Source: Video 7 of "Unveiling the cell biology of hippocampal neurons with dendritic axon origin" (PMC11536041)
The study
The authors use dissociated rat hippocampal neurons to compare cells whose axon leaves from a dendrite (axon-carrying dendrite, AcD, neurons) with cells whose axon leaves from the soma (nonAcD). In AcD neurons the axon and the AcD branch from a shared stem dendrite. The axon initial segment (AIS) is a specialised region of the proximal axon.

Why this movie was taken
It follows a standard dendritic cargo in living DIV7 neurons. Endogenous transferrin receptors (TfR) are labelled with Transferrin-Alexa568, displayed as dark signal on a light background. The AIS was located with a live neurofascin antibody, not evident in this view. Panel A: AcD neuron; panel B: nonAcD neuron. Arrowheads: black, AIS; pink, stem dendrite; yellow, AcD; cyan, regular somatic dendrite. The caption also mentions a black arrow for the axon, not evident in the first and last frames. Spinning-disc confocal, five frames per second; printed clock 00:00 to 00:58 (read as min:s). Scale bar 15 µm.

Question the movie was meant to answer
How do TfR vesicles behave in the marked compartments of each neuron type?

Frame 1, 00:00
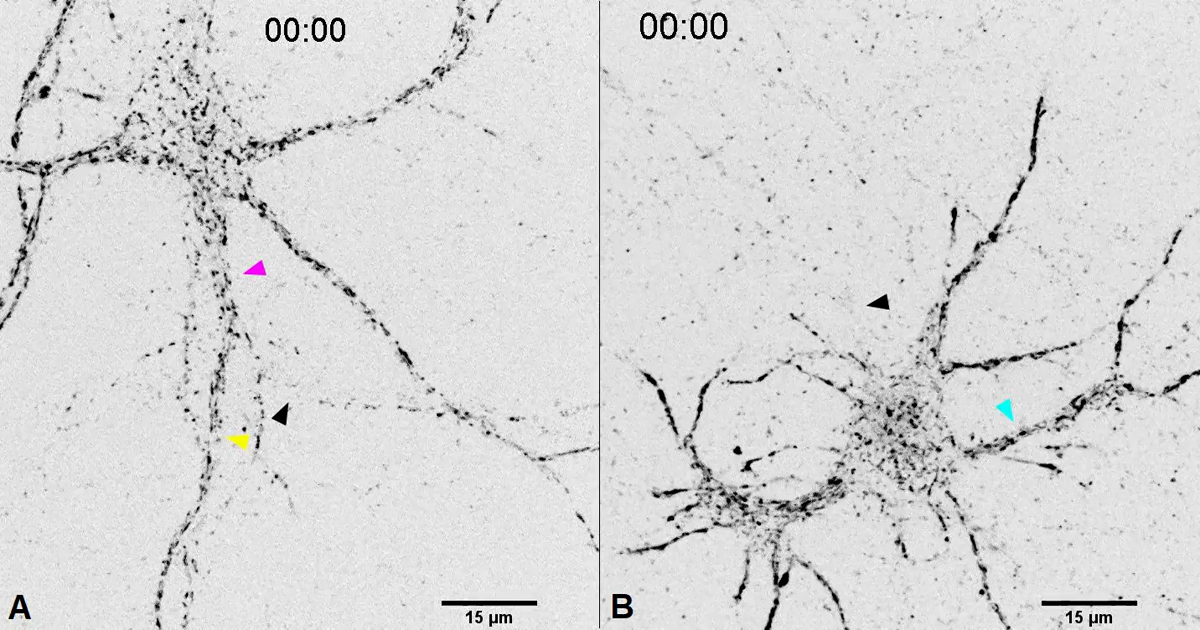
These neurons keep iron uptake and receptor recycling largely in the somatodendritic compartment. TfR binds iron-loaded transferrin, enters by clathrin-mediated endocytosis, releases the iron in acidic endosomes, and returns to the surface with its transferrin still bound. The labelled puncta are therefore probably mostly endosomes and recycling carriers. In other work, dynein and kinesins move such carriers both ways along the mixed-polarity microtubules of dendrites, while sorting at the axon's entrance, including the actin- and ankyrin-G-rich AIS, keeps most of them out of the axon, whose microtubules point uniformly outward.

The AcD neuron poses a special problem, because its stem dendrite must pass TfR carriers to the AcD while the axon branching from that same stem should exclude them. The movie probes where carriers go, stop or turn back.

At the start, both neurons have already loaded their somata and dendrites with TfR puncta. In the AcD neuron, puncta fill the stem and continue into the AcD, whereas the thin process beside the AIS marker carries fewer; overlapping neurites make it uncertain whether all of these belong to the axon. In the nonAcD neuron, the regular dendrite is densely loaded, but the AIS region is nearly empty, with scattered specks like those off the cell. This polarity is already established; one frame cannot reveal motility.

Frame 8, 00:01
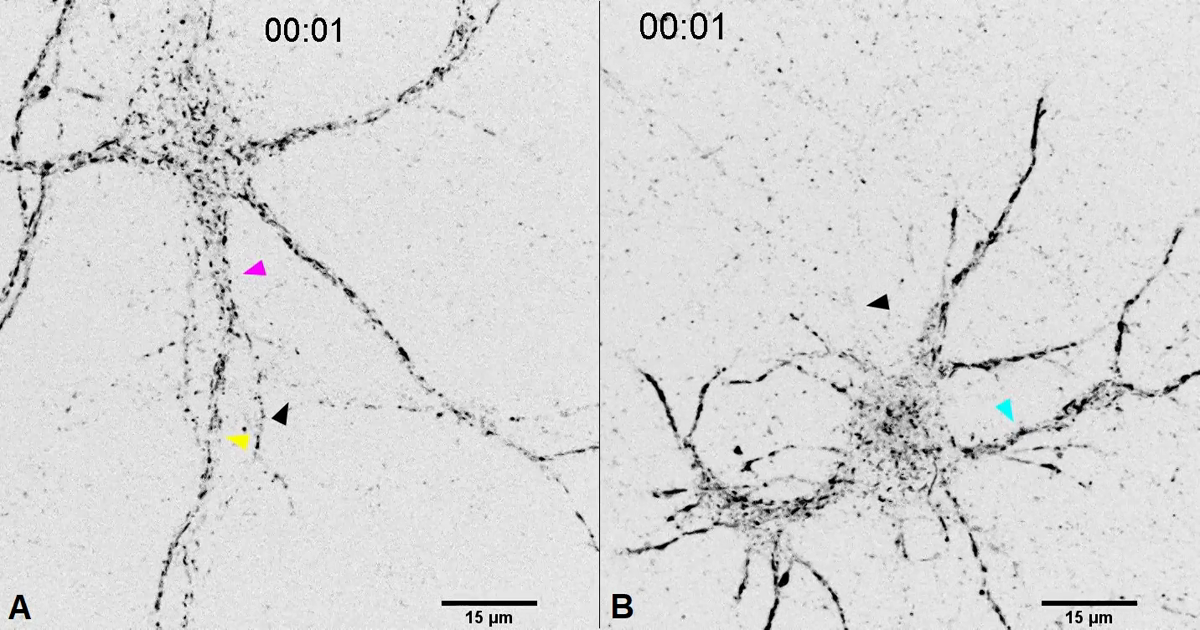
Both neurons reshuffle individual TfR carriers within about a second while their overall polarity holds. In the nonAcD soma, small puncta change position and a thin, curved element a few micrometres long becomes distinct near the bases of the lower dendrites. Similar elongated elements appear where the upper dendrite leaves the soma. Because the curved element persists through the interval, it is probably a real tubule rather than motion blur, although closely aligned vesicles could look the same. In other cells, recycling endosomes form such tubules when motors pull membrane along microtubules, and carriers then bud from them; no budding is resolved here.

The regular dendrite keeps its dense load and the nonAcD AIS region stays nearly empty. In the AcD neuron, puncta in the stem and AcD shift modestly, while the prominent puncta beside the AIS marker stay roughly in place, as expected if they are paused or anchored. I cannot follow any carrier from the stem into either branch, so sorting at the fork remains untested.

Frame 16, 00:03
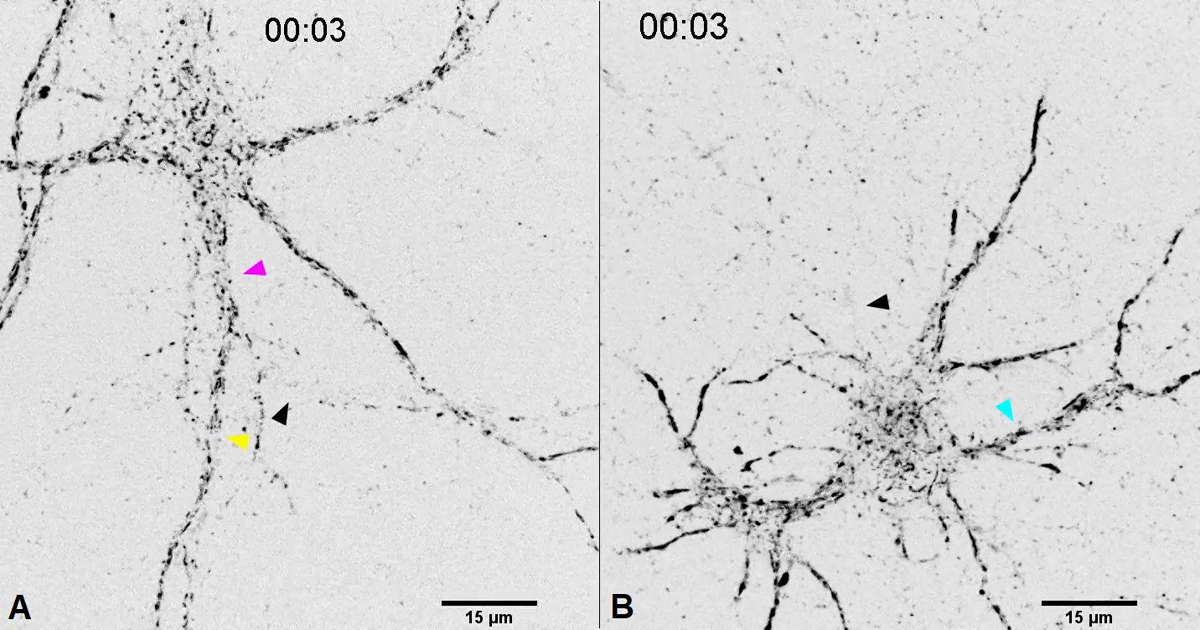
The nonAcD neuron keeps remodelling its endosomes at the junction between soma and dendrites, while neither cell visibly changes where it allows TfR to go. The curved element near the lower dendrite bases persists but shifts and alters its outline over the two seconds, which strengthens the tubule reading; no carrier is seen separating from it. At the base of the upper dendrite, shorter elements give way to longer streaks aligned with the dendrite's axis. These are probably carriers or tubules drawn out along microtubules, though vesicles travelling in file would look similar, and their direction of travel is unclear.

Somatic puncta rearrange within fractions of a second, whereas larger dendritic structures mostly hold position, suggesting a mix of mobile carriers and paused endosomes. The nonAcD AIS region gains no clear train of carriers. In the AcD neuron, the stem and AcD stay loaded and the puncta beside the AIS marker largely remain, so no passage or turning back at the fork can be assigned.

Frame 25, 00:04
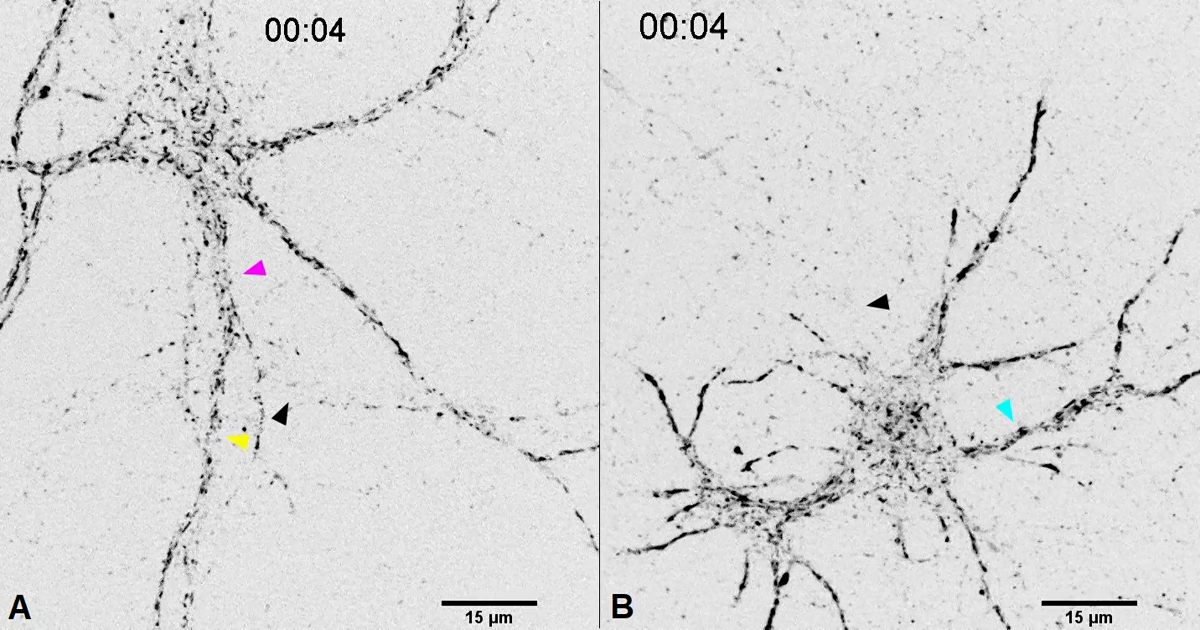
The nonAcD neuron continues to exchange TfR membrane between soma and dendrites through short-lived arrangements of carriers. The curved element near the lower dendrite bases shortens from its somatic end and leaves only a short rod at the dendrite bases within about a second, as expected if a tubule retracted or slid toward the dendrites; tilting out of focus or a breakup would look similar, and no fission is resolved. Short rods and bent elements come and go elsewhere in the soma.

Where the upper dendrite leaves the soma, the streaks thin out, leaving a sparse stretch below a dense cluster farther out. Carriers probably moved out of this stretch along microtubules, but whether they joined the cluster or returned to the soma is unclear. The regular dendrite stays loaded and the AIS region gains no train of carriers.

In the AcD neuron, a short streak just inside the AcD moves about 3 µm toward the soma in two seconds and reaches the level of the fork, so the AcD sends TfR carriers back into the stem as well as holding a stock. On the axon-facing side, a rod-like carrier about 2 µm long sits at the mouth of the thin side process that leads toward the AIS marker, probably the proximal axon, and does not advance.

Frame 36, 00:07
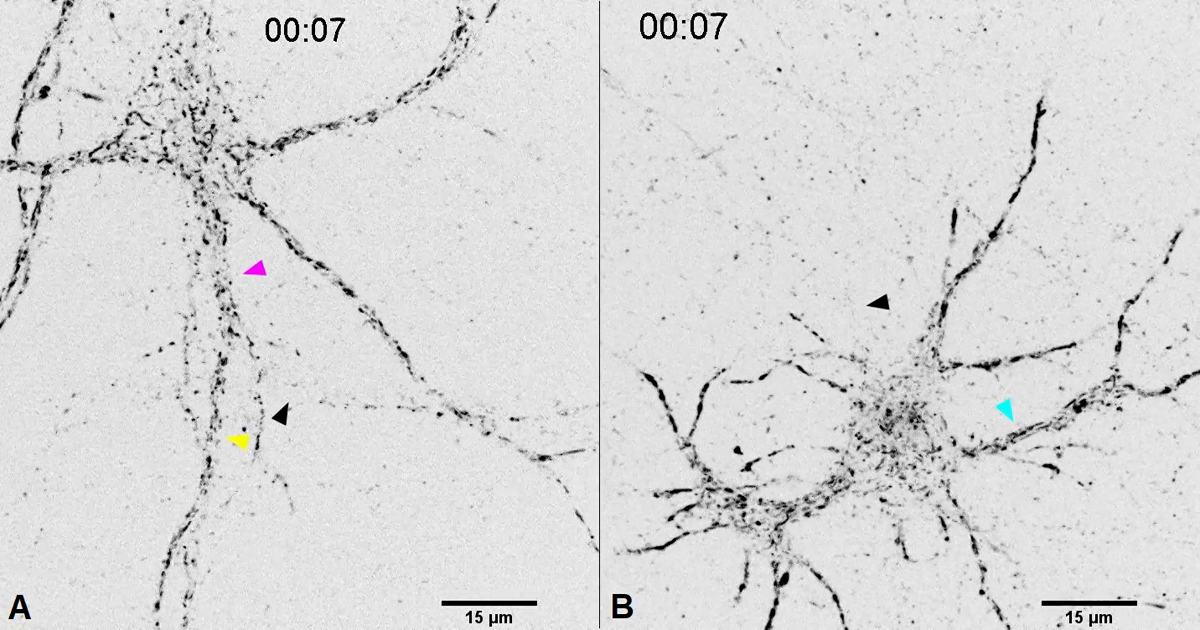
The AcD neuron now returns TfR membrane from the side process toward its stem. A thin streak leaves a small cluster several micrometres out in this process, probably the proximal axon, and runs about 3 µm back toward the stem in roughly two seconds, nearing the rod-like carrier at the mouth. This is the direction expected if dynein pulls dendritic cargo out of the axon's entrance, where microtubules point outward, although a crossing dendrite cannot be excluded. Just past the fork on the AcD side, another thin streak runs outward and joins a compact group, so the dendritic branch takes carriers in at about the same moment.

The nonAcD neuron redistributes TfR carriers within its dendrites. In the regular dendrite, a compact cluster beside the marker gives way over about a second to thinner streaks running side by side, as if carriers left it along parallel microtubule tracks, although a slight change of focus could also separate overlapping endosomes. In the upper dendrite, carriers fill the sparse stretch near its base, so thinning and refilling happen within seconds.

The nonAcD AIS region still gains no train of carriers.

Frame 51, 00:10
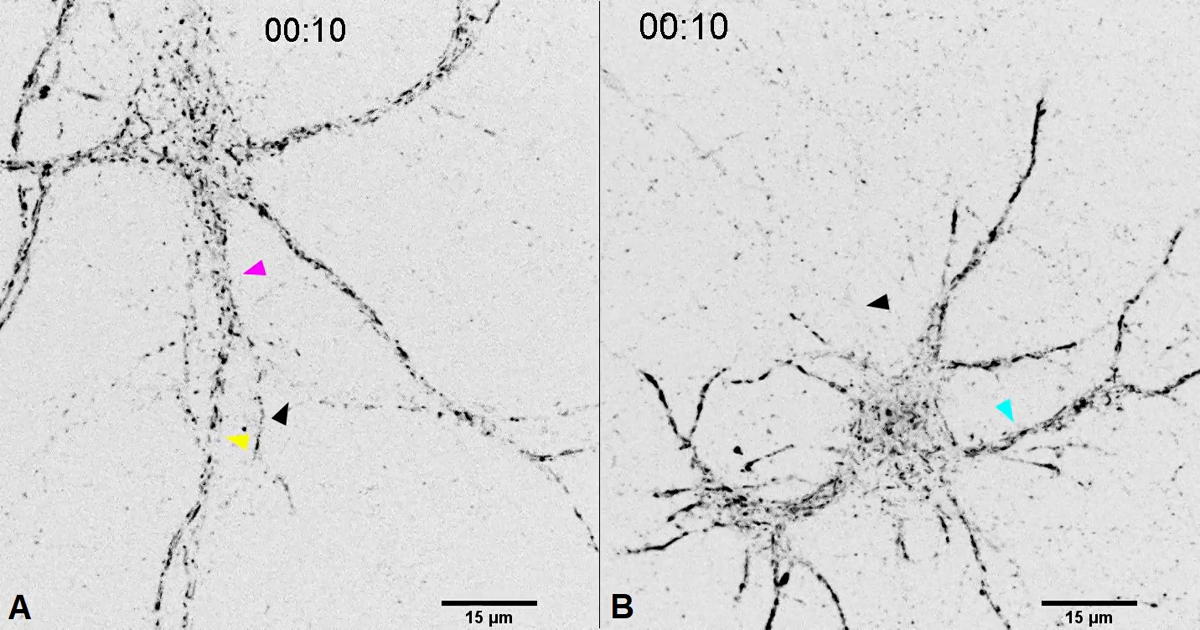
The AcD neuron moves TfR carriers along its AcD in directed runs, which explains why the stretch beside the AcD marker becomes more gapped. Carriers beside and beyond the marker move toward the soma at roughly 1-2 µm/s, a speed typical of microtubule motors. Farther out, a large rod-like carrier that had been still also begins to slide toward the soma.

In the side process, the rod-like carrier stays at the mouth, but a fainter punctum becomes separable just beyond it, moves about 4 µm toward the AIS in about two seconds and stops. If this process is the axon, the entrance is leaky to a weak carrier while the larger one is held; an overlapping neurite could still account for the faint track.

The nonAcD neuron keeps some somatic TfR membrane in long, thin elements. A faint arc curves along the somatic margin toward the base of the regular dendrite for a second or more, probably a recycling tubule or a file of carriers on a curved microtubule bundle. In the regular dendrite, side-by-side streaks draw back into a tighter beaded strand. In its AIS region a few very faint puncta shift, mostly toward the soma, but no train forms.

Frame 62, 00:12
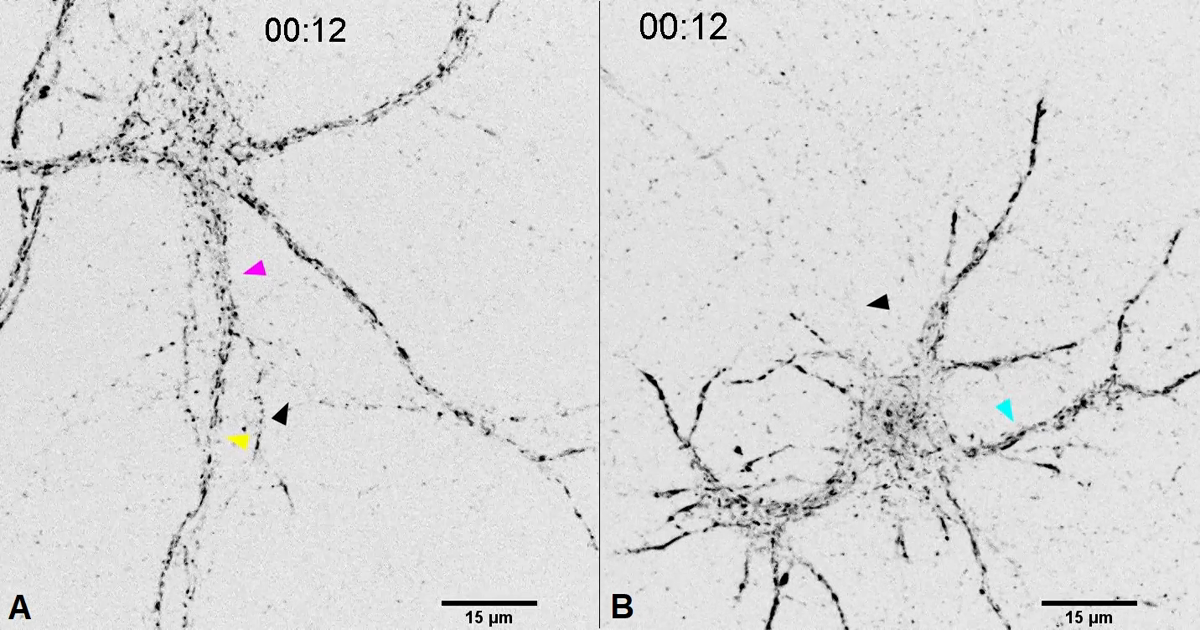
The AcD neuron runs TfR carriers both ways through its AcD. A large rod-like carrier far along the branch slides several micrometres toward the soma and then pauses, a smaller one nearer the stem travels the same way, and another leaves the fork and heads outward. Opposite runs in one branch fit the mixed-polarity microtubules known from dendrites, where either motor class can work in either direction. In the side process, the rod-like carrier still waits at the mouth and the faint punctum beyond it stays where it stopped, so both are paused.

The nonAcD neuron keeps its somatic TfR endosomes in flux while its dendrites hold their load. Larger puncta in the central soma give way to a finer mesh of small puncta and short rods. The label has faded by about a fifth since the start, and specks off the cell fade too, so bleaching below the visible limit contributes alongside any real dispersal. The arc toward the regular dendrite's base remains discernible, favouring a lasting tubule or transport track.

In the nonAcD axon, one faint TfR punctum moves several micrometres toward the soma and approaches the AIS marker, so this process is not wholly free of the receptor.

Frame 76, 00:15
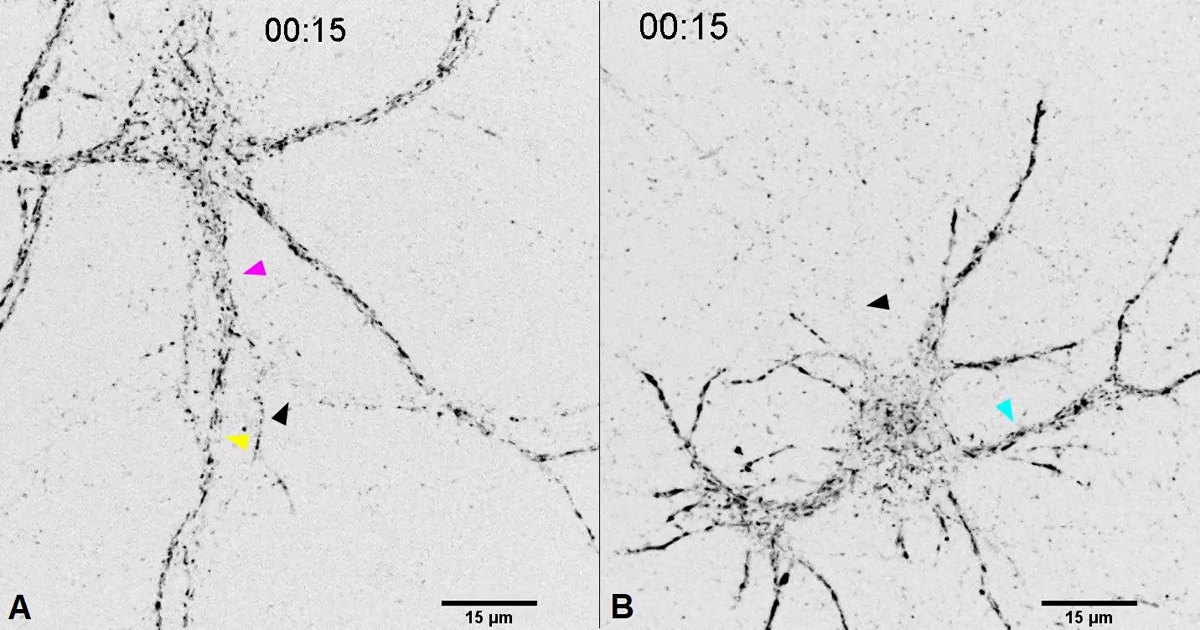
The AcD neuron lets TfR carriers pass one another in its AcD. One carrier that left the fork continues outward while another comes in toward the stem, and they slide past each other on separate lanes without stopping. Both move at about 1-2 µm/s, as expected for motor transport on parallel microtubules. The large rod-like carrier farther out stays paused for about three seconds, so runs and stops coexist in one branch. At the side-process mouth the rod-like carrier remains in place.

The nonAcD neuron keeps its dendritic entrances busy. At the upper dendrite's base, a compact dark group forms about midway through the interval and loosens within a second or so, leaving thin streaks along the dendrite's two sides; carriers probably pause together and then move off on separate tracks. The arc toward the regular dendrite looks broken into short pieces, which favours carriers in file over one continuous tubule.

In the nonAcD axon, the faint punctum that was moving toward the soma comes to rest beside the AIS marker. A stop here suggests that this region can hold carriers coming back from the axon, although one event cannot show a barrier.

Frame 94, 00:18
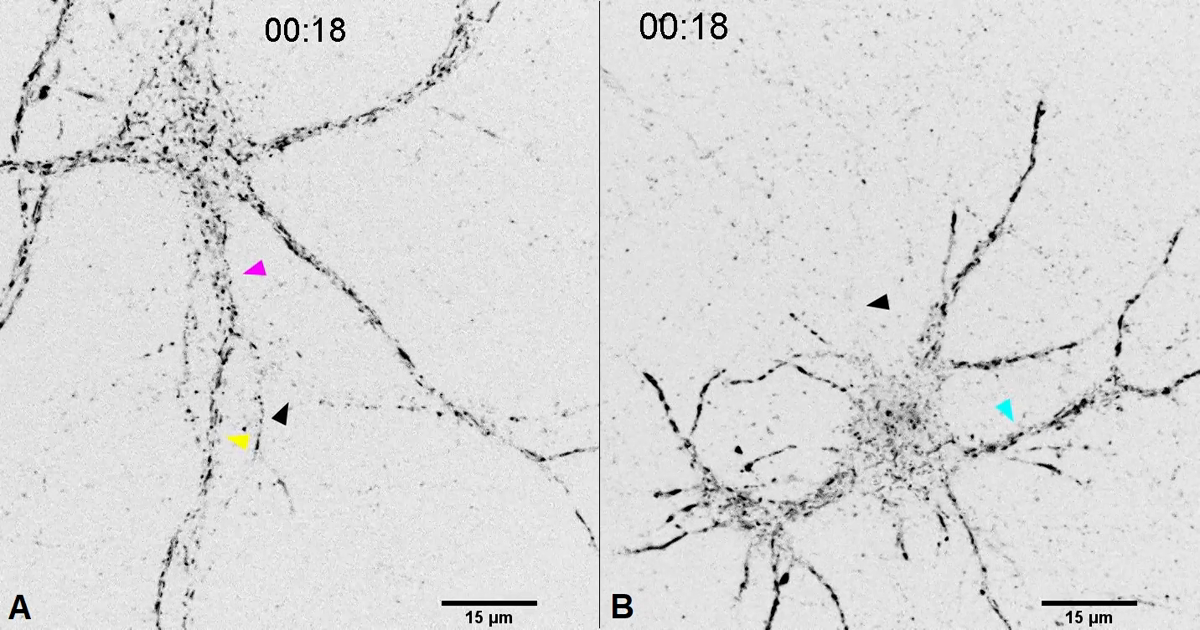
The AcD neuron brings TfR carriers back toward its fork. One that had been travelling inward along the AcD slows and stops just past the fork, and its arrival helps build a compact dark group there that holds for about a second before lengthening. Farther out, the large rod-like carrier resumes its soma-directed slide toward the AcD marker, while a third carrier continues outward. The group is therefore a stopping place on a two-way route. The rod-like carrier at the mouth of the side process stays in place, and the faint punctum beyond it edges farther toward the AIS.

In the soma of this neuron, dots and short rods rearrange continually, and carriers gather at the base of the dendrite on the AIS side while the dense file entering the oblique dendrite loosens. Such local exchange thus also occurs at ordinary dendritic entrances.

The nonAcD soma looks finer-grained as its label continues to fade, probably by bleaching, while its regular dendrite stays loaded. In its axon, a faint punctum remains at the AIS marker and no outward train passes.

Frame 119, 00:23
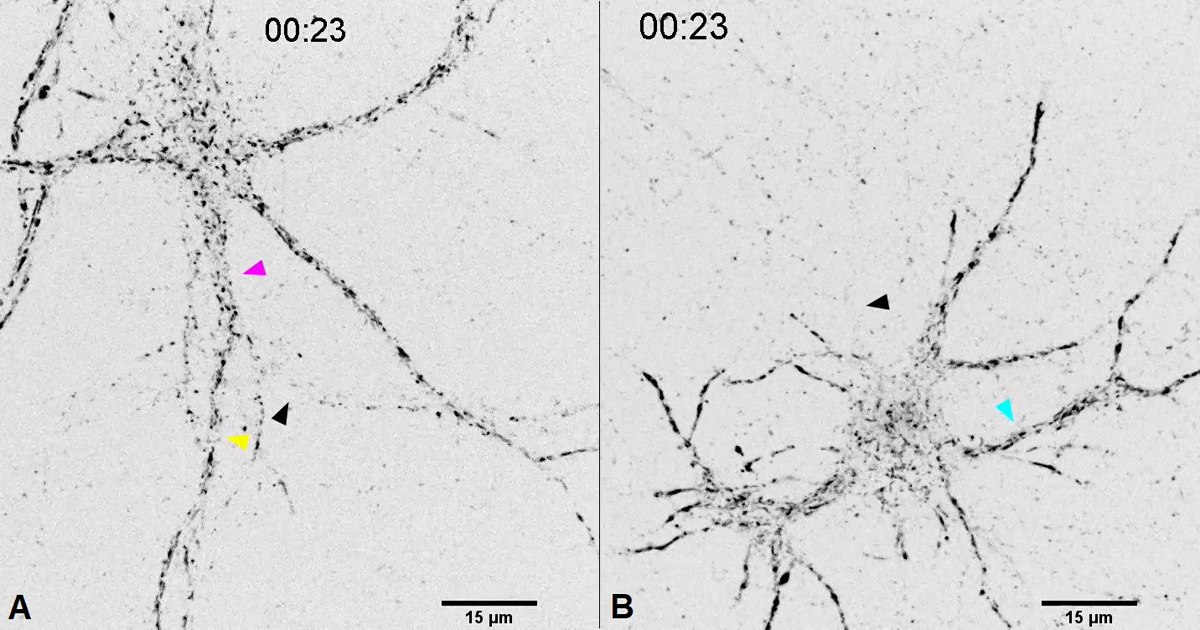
The AcD neuron passes a TfR carrier from the AcD into the stem. The carrier that had paused just beyond the fork moves on, joins the puncta at the fork and continues a few micrometres up the stem, so at least some cargo from the AcD crosses the junction and returns toward the soma. Meanwhile the large rod-like carrier, after travelling about 12 µm inward along the AcD, parks beside the AcD marker. The stem stays loaded throughout, with arrivals and departures roughly balanced.

At the mouth of the side process, the rod-like carrier has edged outward by about a micrometre over many seconds and now begins to turn back toward the stem. As it does so, a fainter element separates from its far side and heads the other way. The waiting rod was therefore paused, not anchored.

In the nonAcD axon, one faint punctum leaves the AIS marker and runs up to about 10 µm back to the soma in some four seconds, a direction and speed that suit dynein. Outward movement of a similar kind is not seen at the marker. The regular dendrite stays loaded.

